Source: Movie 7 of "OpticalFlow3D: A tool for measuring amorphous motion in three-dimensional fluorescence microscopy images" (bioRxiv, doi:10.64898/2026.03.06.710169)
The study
The authors present software that computes optical flow, a motion vector at every voxel derived from intensity changes in space and time, without segmenting or tracking objects. They test it on samples from single cells to a whole embryo.

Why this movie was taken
It is the organism-scale example, a Drosophila embryo filmed during gastrulation (mounted at about stage 5), with no treatment described. Left: SiMView light-sheet images of H2av::mCherry, which marks nuclei (white). Right: the computed flow projected onto the dorsal-ventral axis, from -0.75 µm/min (teal, labelled Ventral, arrow down) to 0.75 µm/min (pink, labelled Dorsal, arrow up). Colour reports direction and speed of motion, not a stain. The axis was computed from the embryo's shape; low-reliability voxels are masked out. Both panels are 3D renderings; grid spacing 50 µm. Volumes were taken every 30 s; the printed clock (MM:SS) runs from 01:30 to 43:30. The frames do not label which end is anterior.

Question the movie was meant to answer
Where, when and in which direction along the dorsal-ventral axis does motion occur in the embryo?

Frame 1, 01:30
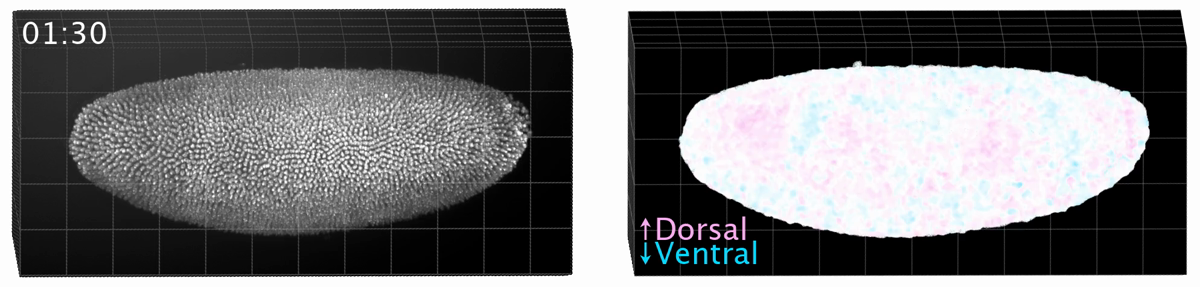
The embryo is at the brink of gastrulation, still a single-layered epithelium wrapped around yolk. H2av::mCherry labels the histones, so each bright spot is a nucleus; they lie closely packed over the whole surface, with no furrow or fold yet visible. A few coarser, rounded nuclei bulge from one pole. These are probably the pole cells, the germline precursors, which would make that end posterior.

From other work, this sheet forms when membrane grows down between about 6,000 syncytial nuclei. Dorsal–ventral and anterior–posterior patterning genes then tell each region how to move. Twist and Snail drive apical myosin contraction, folding the ventral mesoderm inward; a cephalic furrow forms behind the head; the posterior midgut invaginates; and the germband extends by cell intercalation and pulling from the posterior. Because the cells are mechanically coupled and enclose nearly incompressible yolk, a local contraction can move distant tissue. The flow map asks where and when that motion runs dorsally or ventrally.

For now the tissue is almost still along this axis: velocities sit near zero, with weak, patchy dorsal and ventral drift and no coherent tissue-wide stream. The faint opposing patches toward the presumed head may be small nuclear shifts or estimation noise; one frame cannot separate them.

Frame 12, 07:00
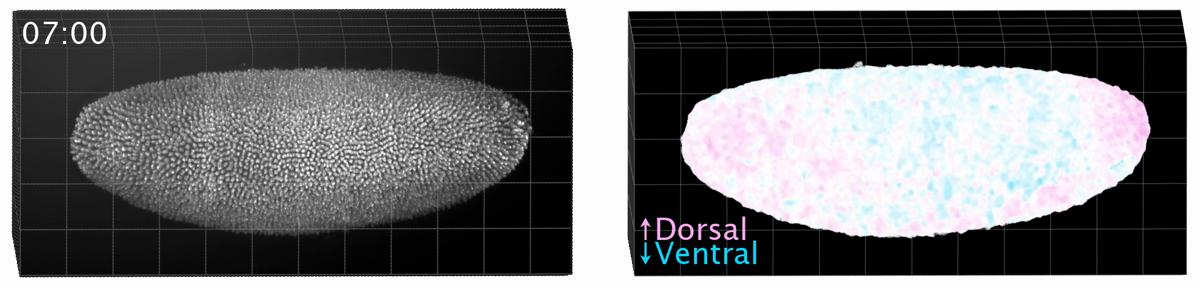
The embryo is still close to rest. The sheet has not folded and the nuclei keep their neighbours. For most of the interval, weak dorsal and ventral drift came and went across the flank within about a minute. That is too brief for sustained morphogenesis, and may be small whole-embryo shifts or estimation noise.

The posterior pole is steadier. Its weak dorsal motion recurs and strengthens by 07:00, while the pole cells stay clustered there. This is where posterior midgut cells contract apically in other work, carrying the pole cells dorsally, so it could be an early sign of that movement. But the head end drifts dorsally almost as much, so slight rocking or bending of the whole embryo explains it as well.

By 07:00 parts of the trunk flank drift faintly ventrally, opposite to both ends. Contracting mesoderm may be starting to pull the lateral ectoderm down, but the ventral midline is out of view, and averaged over the flank the motion is close to zero. No line or cleft of nuclei yet marks the future cephalic furrow.

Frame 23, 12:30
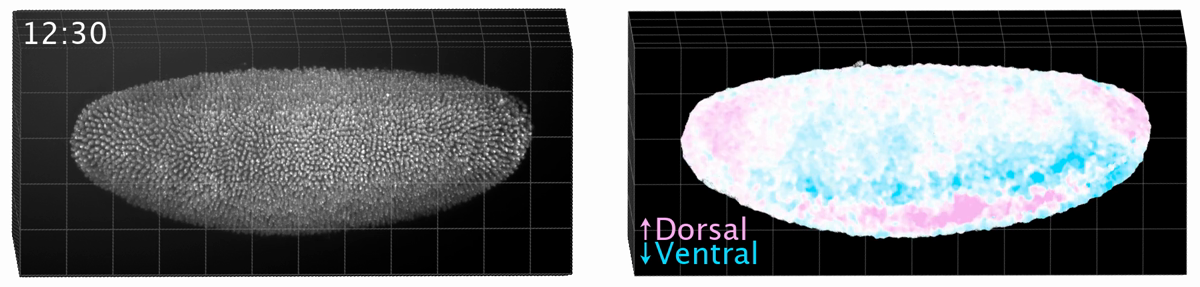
The ventral mesoderm is probably beginning to fold inward and drawing the flank with it. Dorsal motion along the ventral margin, which points into the embryo there, appears patchily around 08:00. By 10:30 it forms a long band, strongest mid-trunk by 12:30. Just above it, lateral cells move ventrally, first toward the posterior from about 09:00, then along most of the trunk. Unlike the earlier flicker, this opposed pair persists and strengthens, supporting the suggested mesodermal pull.

In other work, apical myosin contraction shrinks ventral cell tops and drives their nuclei and cytoplasm basally, while attached lateral cells stretch toward the midline. H2av follows nuclei, so the band could be basal nuclear movement, early tissue invagination, or both. At under about 1 µm/min, nuclei travel less than a cell width in a few minutes, so the sheet still looks intact.

Dorsal drift at the posterior pole fluctuates without accelerating and occurs at the anterior pole too, weakening my midgut reading.

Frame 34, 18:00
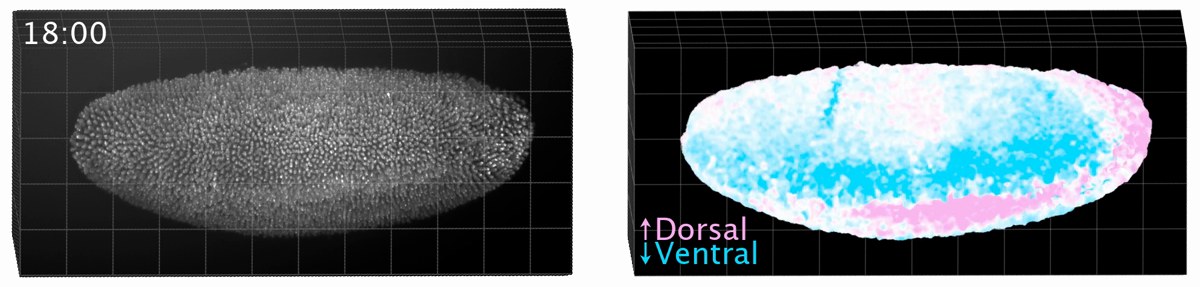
Three movements now run together, each in its own territory. Ventrally, mesoderm folding is probably advancing: the dorsal, inward-pointing band strengthens and lengthens, while mapped ventral motion in the cells above it merges into a trunk-long stream near the scale limit by 18:00. In other work, lateral cells are stretched toward the closing furrow in this way. Yet on the surface only posterior lateral nuclei clearly slide ventrally; mid-trunk nuclei shift by at most about 0.3 µm/min, so part of the mapped stream there may be nuclei changing depth. The furrow itself remains out of view.

From about 15:30 a narrow strip of dorsolateral cells behind the presumed head begins moving ventrally, sharpening by 17:00. This is probably the cephalic furrow starting, although no clear cleft shows among the nuclei. On the dorsal side, inward means ventral; laterally, inward motion lies mostly off this axis.

The two poles now part ways. From about 14:30 the head's dorsal drift reverses to ventral, while posterior dorsal motion strengthens from about 16:00 into a broad cap. That asymmetry restores the midgut reading I had weakened. The authors' depth-cut view of this embryo supports it, showing the posterior dorsal surface already dented by 18:00.

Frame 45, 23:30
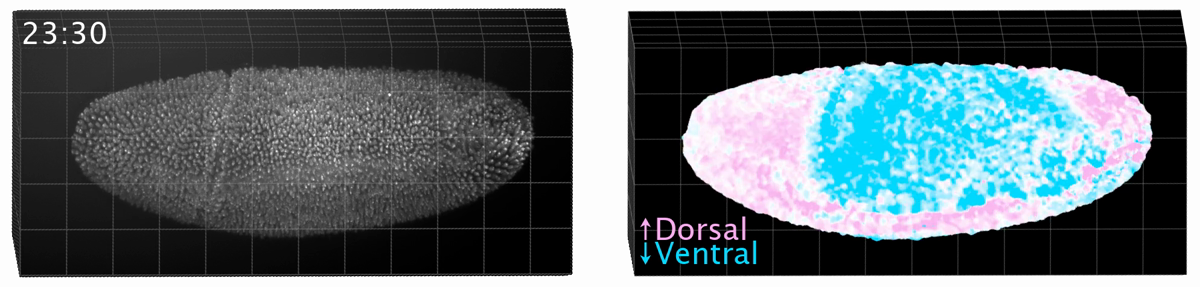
The slow pull becomes a rapid collapse of tissue toward the ventral midline. Until about 20:00 mid-trunk nuclei barely slid. Then the whole trunk flank starts streaming ventrally almost at once, from about 2 µm/min at 20:30 to about 5 µm/min by 23:00, far beyond the map's 0.75 µm/min limit. In other work, mesoderm internalization and lateral ectoderm movement accelerate together in this way when apical constriction gives way to rapid invagination (PMC9081377). Just above the ventral margin, nuclei become more widely spaced, as expected if ventrolateral cells are stretching. The inward-pointing ventral band extends anteriorly but weakens mid-trunk, perhaps because mesodermal nuclei are leaving the visible surface.

The cephalic furrow is confirmed: a notch in the dorsal outline at about 19:00 becomes a cleft running down the flank by 21:30, beside the sheet's sharp front edge. The head drifts ventrally until about 20:30, then reverses to dorsal by 23:30. Yolk displacement or slight embryo bending could drive this.

The rounded pole cells sink from the posterior rim by about 22:00 while posterior tissue moves dorsally, consistent with midgut invagination carrying them in. Germband extension is also beginning, because posterior ventrolateral nuclei now slide toward the posterior pole at a few µm/min.

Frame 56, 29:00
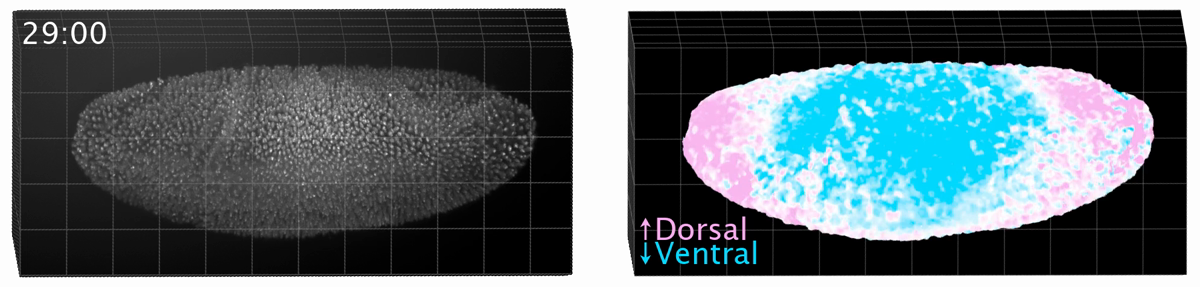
Mesoderm internalization is probably ending, and the trunk is passing from furrow-driven pulling into germband extension. The inward-pointing ventral band briefly recovers around 24:30, so nuclei had not all left the surface when it weakened. From about 25:30 its central part flips to ventral motion as the ectodermal stream reaches the ventral margin, probably replacing the mesoderm there. By 29:00 that margin stream has faded.

Ventral flow of the flank passes its peak, falling from about 5-6 µm/min near 24:00 to about 3.5 µm/min, and retreats from the posterior. There nuclei increasingly slide toward the posterior pole, at about 3 µm/min by 29:00, while the anterior trunk hardly moves along that axis. In other work, intercalation plus a pull from the invaginating midgut stretches the germband most strongly near its posterior end (PMC4636290).

A hollow opens in the posterior dorsal outline from about 27:30. Its rear lip moves forward, and dorsal motion spreads over the nearby flank, consistent with midgut invagination carrying tissue around the pole.

Head dorsal motion fades beside the furrow after 25:30 but strengthens toward the anterior tip until 29:00. By 28:30-29:00 a cluster of dorsal head nuclei becomes compact and very bright, as condensing mitotic chromosomes would. This is probably the first post-blastoderm mitotic domain in view.

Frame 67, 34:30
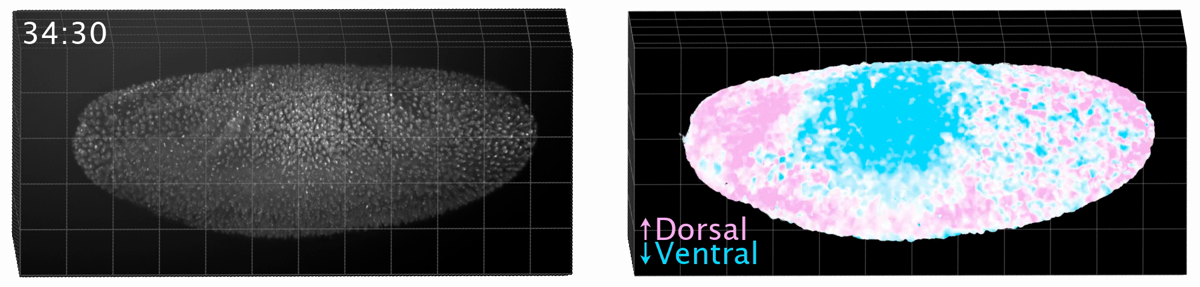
Germband extension now dominates the posterior trunk. The dorsal flow that had spread forward breaks up after about 31:30 into a mosaic of nucleus-sized dorsal and ventral spots, yet the nuclei there sweep together toward the posterior pole at about 5 µm/min laterally and faster dorsolaterally. They cover 2-4 µm between volumes, a large part of the distance to their neighbours, so the spots are more likely flow errors on fast-sliding nuclei than real opposed movements. The authors' anterior-posterior map of this embryo shows coherent posteriorward flow there. Posterior tissue closes over the dorsal hollow by about 32:30, and dorsal flow remains around the posterior rim, where the sheet turns onto the dorsal side.

Ventral convergence continues more slowly, at about 2-3 µm/min, in a compact dorsolateral territory behind the cephalic furrow.

The head is dividing. Bright condensed nuclei spread over its dorsal side from 29:30, and by 31:30-34:30 many lie as small close pairs, as separating anaphase chromosomes would. In other work, mitotic domains start in the head about 20 min after gastrulation begins, and their rounding cells expand and compress neighbours (PMC12527948). That compression, yolk movement or local folding could cause the patchy head flow, including the dorsal motion that rebuilds just ahead of the furrow from about 31:30.

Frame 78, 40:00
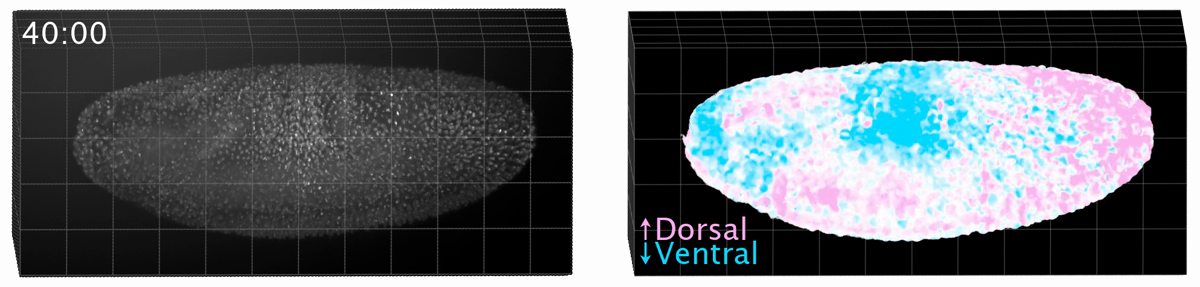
Germband extension is still carrying tissue around the posterior, and the trunk is being drawn apart behind its slow-moving anterior part. From about 36:30 a coherent dorsal stream replaces the mosaic over the posterior cap, strongest on its dorsal side by 39:00 and still broad at 40:00. This fits tissue turning onto the dorsal side behind the invaginating midgut.

In the dorsolateral trunk, a nucleus-poor gap running dorsal–ventral appears around 37:30 and clears by 39:00. Crowded nuclei in front form a narrower band, while those behind become sparse. Nuclei in front barely move along the embryo, whereas those about 100 µm behind slide posteriorly at about 3-5 µm/min, so stretching of the tissue between them could thin out the nuclei. A dorsal fold or flattening amnioserosa could also do so; no notch in the outline shows a fold. Ventral flow contracts to the crowded band and slows to about 1.5 µm/min as convergence wanes.

Ventrolateral anterior trunk moves dorsally, strongest near 39:30, possibly a return flow. The head's dorsal motion fades; ventral motion appears near the furrow by 37:30 and reaches the anterior tip by 40:00. The renewed opposition across the furrow was therefore transient; yolk displacement, rearrangement or continuing divisions could explain the reversal.

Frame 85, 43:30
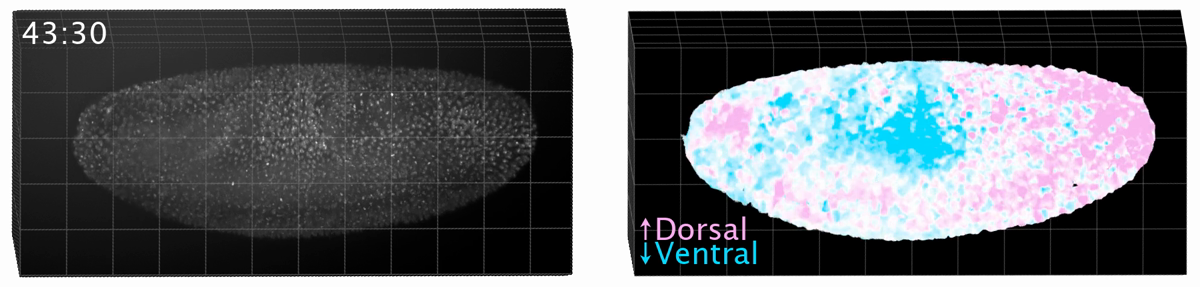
Posterior tissue is probably still turning onto the dorsal side as germband extension continues. Its dorsal stream persists across successive volumes, and by 43:30 it fills the posterior cap more evenly and reaches farther forward, though nucleus-sized ventral spots remain ahead of it. Nuclei on the posterior flank still slide toward the pole at about 3 µm/min, slower than before. Nuclei at this end now look more crowded than those just anterior, consistent with tissue gathering behind the sparse dorsolateral region, although nuclear depth could contribute.

In the anterior trunk, ventral motion spreads from the dorsolateral band to mid-flank and toward the cephalic furrow by 42:30, then becomes more compact again. Despite that brief spread the nuclei keep slowing, from about 1.5 to about 1 µm/min or less, so convergence is still waning. The map stays near its 0.75 µm/min limit in the band and so hides most of this deceleration.

The ventrolateral dorsal flow fades after 41:30. The head's ventral motion also weakens, and dorsal motion returns on its flank by 42:30. These reversals fit local rearrangement, cell division or yolk displacement better than a sustained head movement.

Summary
The gastrulating embryo is a mechanically coupled epithelium around yolk, so local shape changes can move distant tissue. At 01:30 the H2av-labelled sheet was intact and nearly still. From about 08:00 a ventral band moved dorsally, into the embryo, probably as mesoderm began folding; lateral cells moved ventrally, though mid-trunk nuclei hardly slid. At about 20:00 the movement changed abruptly: the whole trunk flank streamed ventrally, reaching about 5 µm/min by 23:00, as the cephalic furrow cleft opened and pole cells sank from the posterior rim. From about 25:30 the inward-pointing band gave way to arriving ectoderm, probably because mesoderm was internalized.

The trunk then passed into germband extension. Posterior nuclei slid toward the pole, at about 5 µm/min or more by 34:30, while ventral flow slowed and shrank to a territory behind the furrow. Dorsal head nuclei condensed from about 28:30 and then formed close pairs, probably the first mitotic domain in view. Around 37:30 dorsolateral nuclei thinned out, through stretching, a dorsal fold or flattening amnioserosa. By 43:30 dorsal motion filled the posterior cap, consistent with tissue turning onto the dorsal side. Myosin contraction and intercalation are known from other work, not shown here.

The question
Partly answered. The map shows where, when and in which direction the visible surface moves along this axis: little at 01:30; opposed ventral-band and lateral motion at 12:30; trunk-wide ventral motion with dorsal motion at both ends at 23:30; ventral motion confined to the anterior trunk at 34:30; and broad posterior dorsal motion at 43:30.

It does not establish causes. The ventral midline and internal tissues are out of view, anterior–posterior motion is left out, and laterally inward motion lies mostly off this axis. The 0.75 µm/min limit is several times below the real peak speed, so it hides both the acceleration at 20:00 and the later slowing. Isolated patches may be estimation noise. One embryo cannot show how variable the pattern is.

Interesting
1. Head motion repeatedly reverses: dorsal to ventral around 14:30, back to dorsal between 20:30 and 23:30, ventral by 40:00, partly dorsal again by 42:30. Yolk displacement, embryo bending or, after 28:30, dividing cells could cause this. The reversals are fairly certain, their cause is not. Tracking yolk and head nuclei together, and repeating with head divisions blocked (*string* mutants) or without a cephalic furrow (*eve* or *btd* mutants), would help.

2. A dorsolateral territory behind the furrow keeps moving ventrally after the inward-pointing band disappears, through 43:30, though ever more slowly. Germband convergence may sustain it independently of mesoderm pull. The persistence is clear; the mechanism is a moderate-confidence guess. Compare *twist snail* mutants with embryos whose germband extension is blocked, or cut the neighbouring tissue by laser.

3. Nucleus-sized opposing spots cover the posterior trunk at 34:30, where nuclei sweep posteriorly by 2-4 µm between volumes. Flow errors on these fast nuclei are the likelier cause, with moderate confidence; a small contribution from intercalation or division remains possible. Faster imaging with a membrane marker, and comparison with tracked nuclei, would discriminate.

